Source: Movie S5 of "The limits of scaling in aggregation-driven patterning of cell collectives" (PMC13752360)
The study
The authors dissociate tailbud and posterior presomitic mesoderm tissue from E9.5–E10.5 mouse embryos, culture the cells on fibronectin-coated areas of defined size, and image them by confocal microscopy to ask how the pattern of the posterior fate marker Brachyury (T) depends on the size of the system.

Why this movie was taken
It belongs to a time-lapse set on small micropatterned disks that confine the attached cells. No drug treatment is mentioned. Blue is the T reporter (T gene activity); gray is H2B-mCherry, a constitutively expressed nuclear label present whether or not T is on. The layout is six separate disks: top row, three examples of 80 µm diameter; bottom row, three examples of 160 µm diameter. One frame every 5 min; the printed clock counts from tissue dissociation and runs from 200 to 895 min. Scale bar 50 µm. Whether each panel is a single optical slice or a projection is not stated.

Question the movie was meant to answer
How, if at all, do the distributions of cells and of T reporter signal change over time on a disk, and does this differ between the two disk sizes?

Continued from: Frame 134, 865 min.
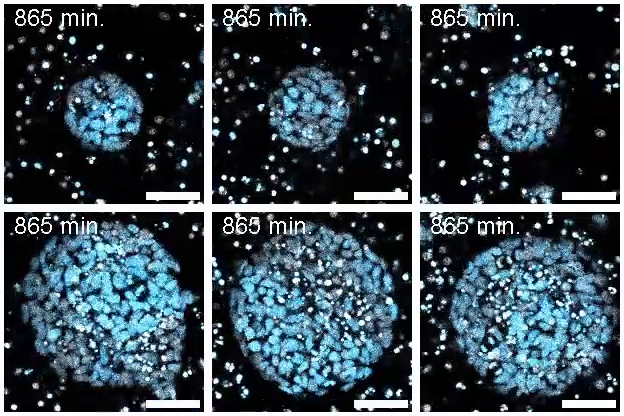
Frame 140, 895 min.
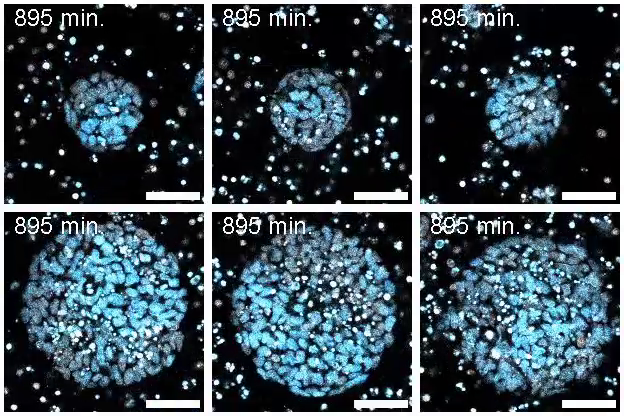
The posterior collectives end the movie with T-high and T-low cells in separate neighbourhoods, while tension still reshapes their rims. In the first 160 µm disk, cells draw in the lower-right tail by about 880 min and the right-hand projection by 885 min, leaving a smooth circle. Its T-high domain still touches the right edge, with lower T at left and base. The second keeps low T across its top and right flank, while T-high cells hold the left, the base and the lower right. The third retains a T-high centre and dimmer rim, although its lower left loosens.

At 80 µm, the first is T-high below its upper cap and the third T-high on its left, whereas the second regains a T-high cluster inside flattened, low-T rim nuclei. Widespread T has thus given way to essentially one main T-high domain per disk at both sizes, one-sided in some and near the centre in others. Loss of posterior fate in the T-low cells, together with sorting, probably explains this, but the reporter alone cannot separate them, and three disks per size cannot establish a size rule.

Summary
Tailbud and posterior presomitic mesoderm cells attach to fibronectin disks in a mixed, mostly T-positive state (200 min), then make collectives by crawling, adhering and exchanging neighbours. They fill most large gaps by 330 min, while divisions from about 215 min show that some cells keep cycling. Their margins repeatedly send out strands and pull them back, for example around 450-460 min in the second small island, probably because actomyosin tension and cohesion outcompete weak grip beyond the disk. T becomes regional gradually rather than suddenly. A lower-T patch sits near the second large disk's centre from about 380 min and spreads toward its top; another forms on the first's lower-left margin by about 410-440 min. Rims dim in the third large disk from about 650 min, and one-sidedness appears in the third small island from about 590 min. A lower-T group also crawls in and fuses with the first large disk (640-670 min). By 895 min every disk holds T-high and T-low neighbourhoods. In the first large disk the core keeps its T level relative to H2B-mCherry while the lower-left margin falls by about a third, so loss of reporter contributes and sorting alone is not enough. Reporter lag, cell depth and untracked cells leave the mechanism open.

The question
The movie answers this partly. The redistribution is clear: gapped, ragged collectives (200 min) become continuous and rounder, and regional variation in T rises about 1.5- to 3-fold by 895 min. The arrangement does not differ clearly with size. Every disk ends with essentially one main T-high domain. At each size two disks are one-sided or off-centre and one is near-concentric: at 80 µm, T-high below (first), left (third) and central (second); at 160 µm, T-high toward the upper right (first), left and base (second) and roughly central (third). In the same study's larger well, several T-high patches form around a T-low middle, so both disk sizes may be too small for more than one domain. In the movies with actin dynamics frozen, regional T contrast stays flat and rises only slightly late after washout, which supports a need for cell movement, although such drugs may also alter signalling. Three disks per size cannot establish a size rule.

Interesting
1. The T-high domain is broader in larger collectives: at the end it covers roughly 1,800-1,900 µm² on the 80 µm disks and 6,600-9,500 µm² on the 160 µm disks, about half of each collective. Domain size may scale with the collective rather than follow a fixed length. My confidence is low to moderate, since the threshold was set within each disk; measure T in three dimensions across many disks of graded diameter.

2. Small bright H2B-mCherry bodies accumulate inside the large collectives, in the second from about 4 per frame at 500 min to about 25 by 750 min. They lie preferentially in lower-T regions of the first and second disks, but not clearly in the third. Dying cells may disturb local signalling, or crowding or fate loss may promote death. I am fairly sure of the accumulation, less sure of death, and unsure of the link. A live caspase reporter and caspase inhibition would test it.

3. Elongated nuclei line smooth rims, and outward strands withdraw within 5-15 min. A contractile edge may maintain the boundary and flatten rim cells, perhaps affecting T. Tension is moderately likely, the T link speculative. Laser cuts and myosin inhibition, with T tracked in single cells, would test both.

